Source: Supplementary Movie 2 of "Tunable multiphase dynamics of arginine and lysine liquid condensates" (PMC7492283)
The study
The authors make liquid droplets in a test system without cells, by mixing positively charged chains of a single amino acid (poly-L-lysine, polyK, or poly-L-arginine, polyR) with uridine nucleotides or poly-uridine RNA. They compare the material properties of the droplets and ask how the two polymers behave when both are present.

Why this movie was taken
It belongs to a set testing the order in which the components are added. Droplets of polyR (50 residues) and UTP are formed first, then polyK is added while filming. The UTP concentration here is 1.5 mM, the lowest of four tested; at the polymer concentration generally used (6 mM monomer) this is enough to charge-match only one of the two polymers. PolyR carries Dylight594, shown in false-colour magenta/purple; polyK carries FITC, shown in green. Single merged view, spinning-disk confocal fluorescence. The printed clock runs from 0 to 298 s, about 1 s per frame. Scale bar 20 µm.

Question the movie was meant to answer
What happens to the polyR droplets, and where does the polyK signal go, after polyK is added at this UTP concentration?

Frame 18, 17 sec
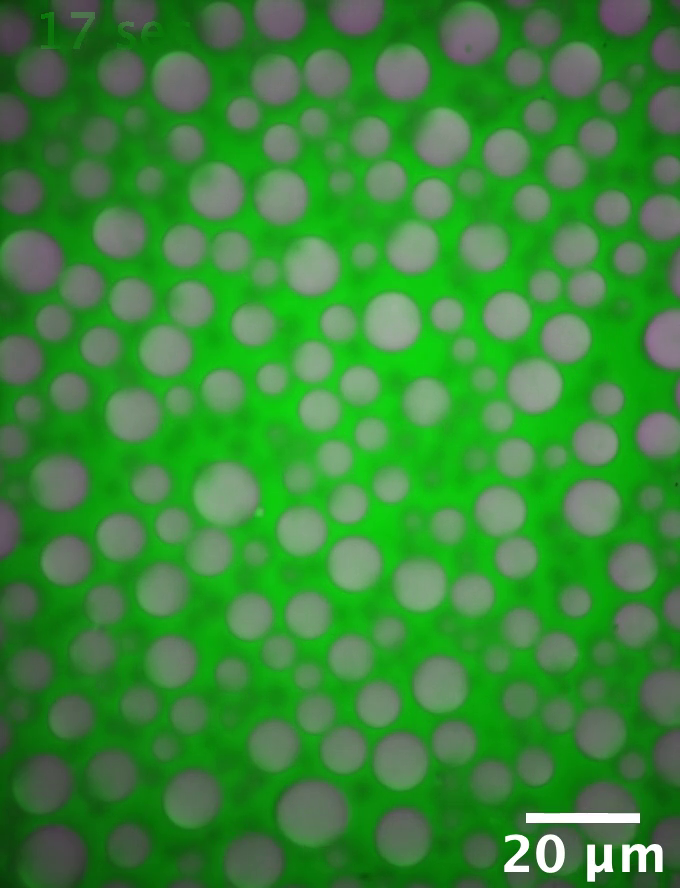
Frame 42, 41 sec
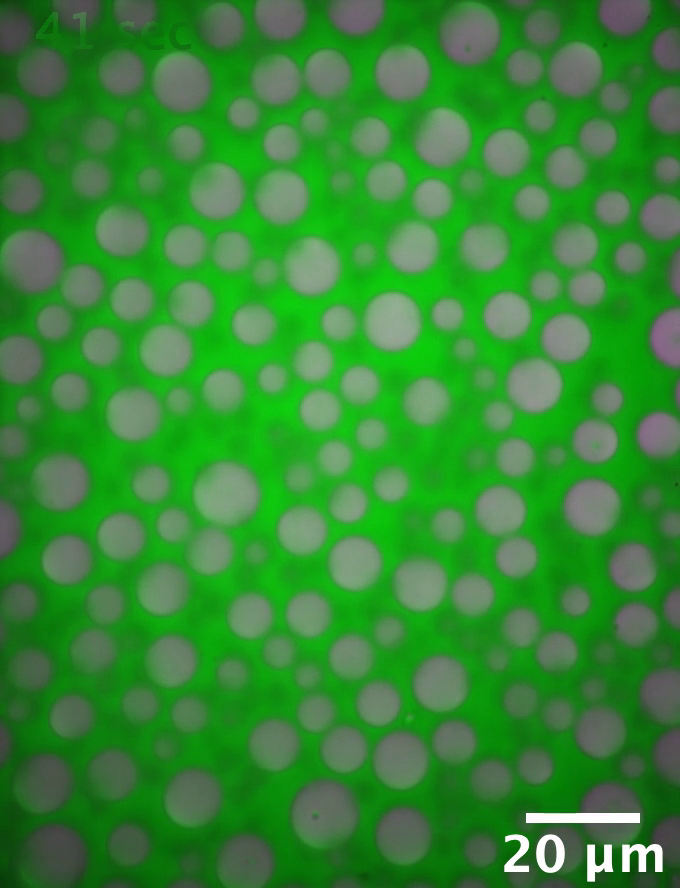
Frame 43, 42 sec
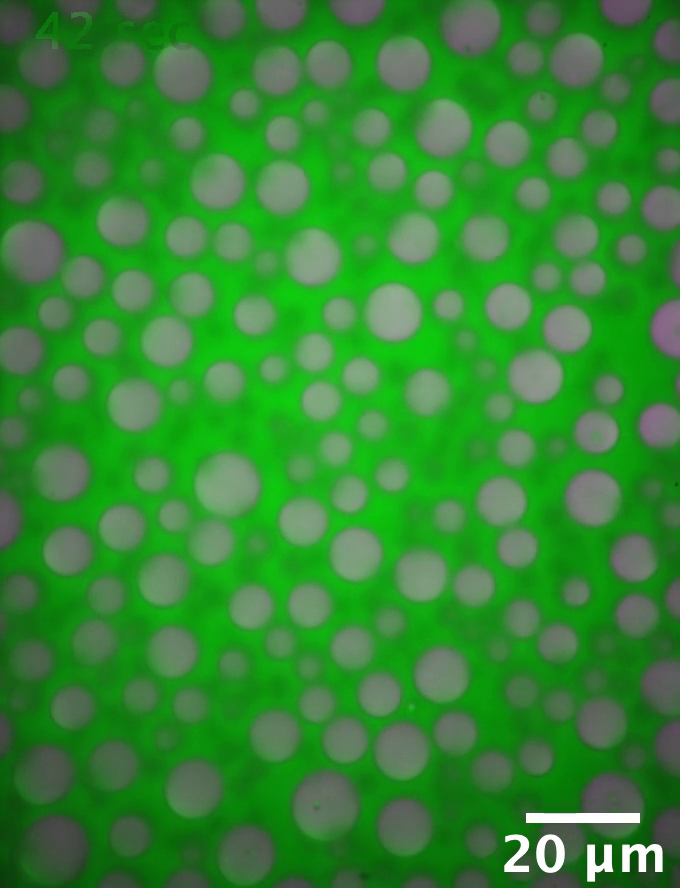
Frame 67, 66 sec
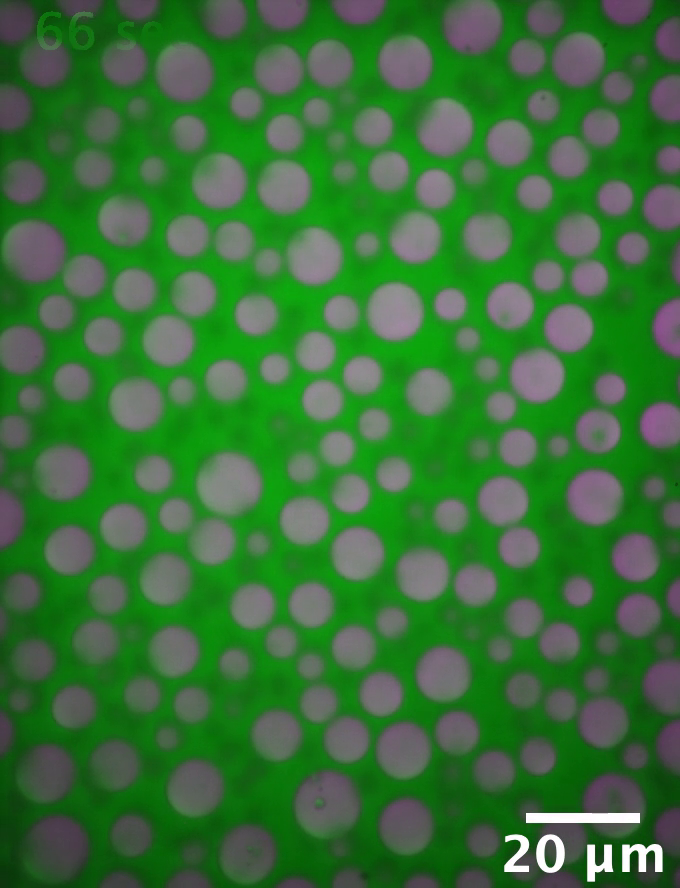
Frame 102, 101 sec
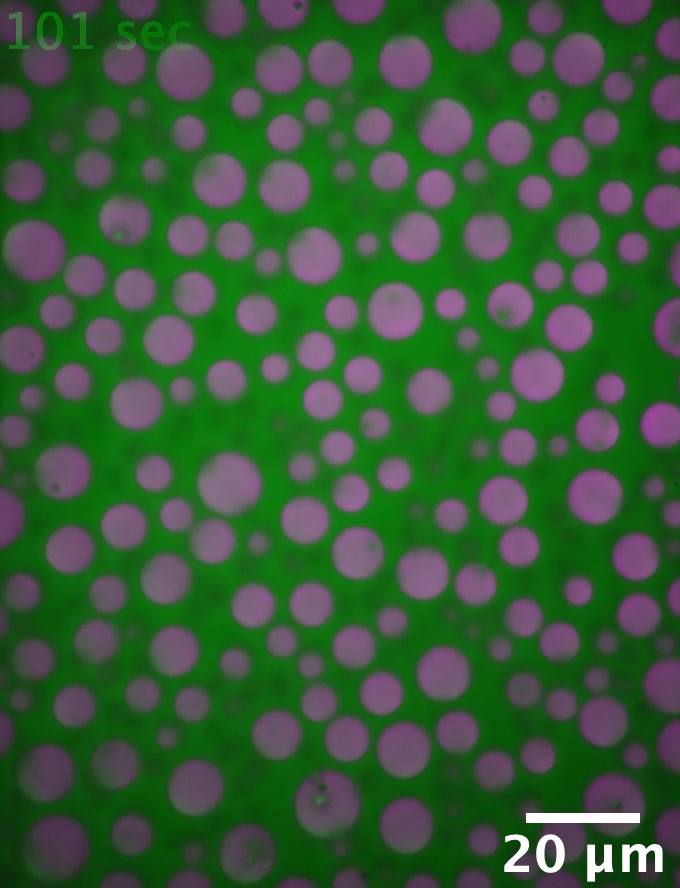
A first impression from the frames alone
A brief fusion event appears to mark droplets that develop vacuoles much later. Seen: all six merged droplets followed in the notes gained pockets, against roughly one in ten of the other droplets above 5.5 µm. FITC spots sat in two merged droplets by about 20–25 s, before large pockets grew. Inference: coalescence while polyK is arriving may fold polyK-rich interface or outside solution into the product, leaving a seed that grows tens of seconds later. The droplet would then carry a memory of its fusion history. Merged droplets are also larger, which could independently favour vacuoles.

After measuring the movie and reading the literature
Droplets that fuse often gain internal pockets
When polyR droplets fused as polyK was washed in, all 6 visible fusion products in this movie (15 of 20 over three movies) developed internal pockets, mostly starting as a tiny dark dot within seconds, against 11 of 134 droplets here (52 of 379 over three movies) with no visible fusion.

What could not be tested comes first: nobody forced a fusion, there is no 3D view, and no movie opened gave a usable fusion before polyK. Cause, and any need for polyK, remain open.

The first reader noticed that merged polyR droplets became hollow. I tracked the droplets. Six fusions are visible, all within frames 15-17 as FITC rises, and 6 of 6 products gained pockets. Of droplets at least 5.5 µm wide with no visible fusion, 11 of 134 did. Size does not explain this here: among the largest it is 5 of 5 against 6 of 44, and radius-matched neighbours have pockets in 9-16%.

The word 'later' needs correcting. In four of five timed products a dark polyR dot is present by frames 21-26, 5-11 s after fusion; the fifth appears at frame 61. Unfused onsets are frames 44-134. Many pockets later vanish, and the published 1 h and 24 h images at this UTP level show uniform droplets.

FITC is a weak clue. Four products start with pockets 3-9% brighter than their surroundings and one with none; four unfused droplets start 6-11% dimmer and seven about level. Early seeds mostly lie between body and outside, as trapped outside liquid would after blur, but a thin polyK film is not excluded.

Other movies limit the claim. Movie 4: 4 of 4 early products, 0 of 1 late, against 9 of 99. Movie 3: only 5 of 9 against 32 of 146, which weakens to p = 0.07 at radius 19 px and above; clear early dots 3 of 9 against 1 of 146, all in three-droplet fusions. Over three movies it is 15 of 20 against 52 of 379. Seeds elsewhere were not consistently FITC-rich. At least six pocketed droplets here showed no clear fusion, and two probable out-of-plane fusions gave none. Fusion therefore raises the odds but is neither required nor sufficient.

The paper reports buffer vacuoles in the reverse addition with pU RNA, says UTP samples lacked them and attributes them to polyK droplet disassembly; fusion is not mentioned as their source. Fusing water droplets are known to trap surrounding oil, and growing, bursting vacuoles are known in DNA droplets. What remains is a new setting for fusion-born inclusions that swell and fade. Four short searches support that, so novelty is provisional. Size-matched forced fusion, before and during polyK arrival, would decide the cause.

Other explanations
1) Size alone (<0.05 in Movie 2): radius-matched unfused droplets have pockets in 9-16%. In Movie 3 size matters more: matched incidence 11-32%, and the any-pocket excess at radius >=19 px is p = 0.07.
2) PolyK-rich interface folded in (about 0.15): some seeds are FITC-rich, but in the early Movie 2 seeds not above the outside, and others are FITC-poor (0.91-0.96). Not excluded: blur hides a thin film.
3) Common cause (about 0.15): a flow or composition pulse both drives fusion and promotes pockets. Fusions cluster in 3 s as FITC rises. Does not by itself predict dots within seconds only in products; needs forced fusion.
4) Debris (about 0.05): static dots predate addition in droplet 10 and Movie 4 droplet 199; product dots are new and grow.
5) Overlying-droplet shading or focus: does not fit sharp interior dots that grow for over 100 s.

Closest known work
PMC9977408 (opened by keyword passages): nearest. Coalescing sessile water droplets in dichloroethane trap the continuous phase between them as inclusions. Same: fusion creates inclusions. Differs: water/oil on an electrode, large droplets, no delayed swelling or loss in a polymer condensate.
PMC10275875 (opened by passages): vacuoles in DNA droplets appear, grow and burst under enzyme digestion. Same: growth and bursting. Differs: passages found give no fusion-born seed.
PMC7492283 (source): vacuoles of presumed buffer in the same polymers, reverse addition; no fusion link.
PMC4756681 (abstract opening only): polylysine/DNA droplets vacuolise, fuse and eject in an electric field; no fusion-to-vacuole link in the part seen.
Left as new: fusion-associated seeds that swell and fade in polyR/UTP coacervates during polyK addition.

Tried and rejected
Size as sole cause in Movie 2. Merges at frames 172-245 rejected as pockets splitting the mask. Radius jumps near frames 46-47 rejected as following the frame-43 field jump. Movie 4 'merge' at frame 9 rejected as a focus jump. Shading change as an axial-fusion test: not clean, 34 and 61 negative. General FITC enrichment of seeds rejected. 100% incidence as a rule rejected (Movie 3).

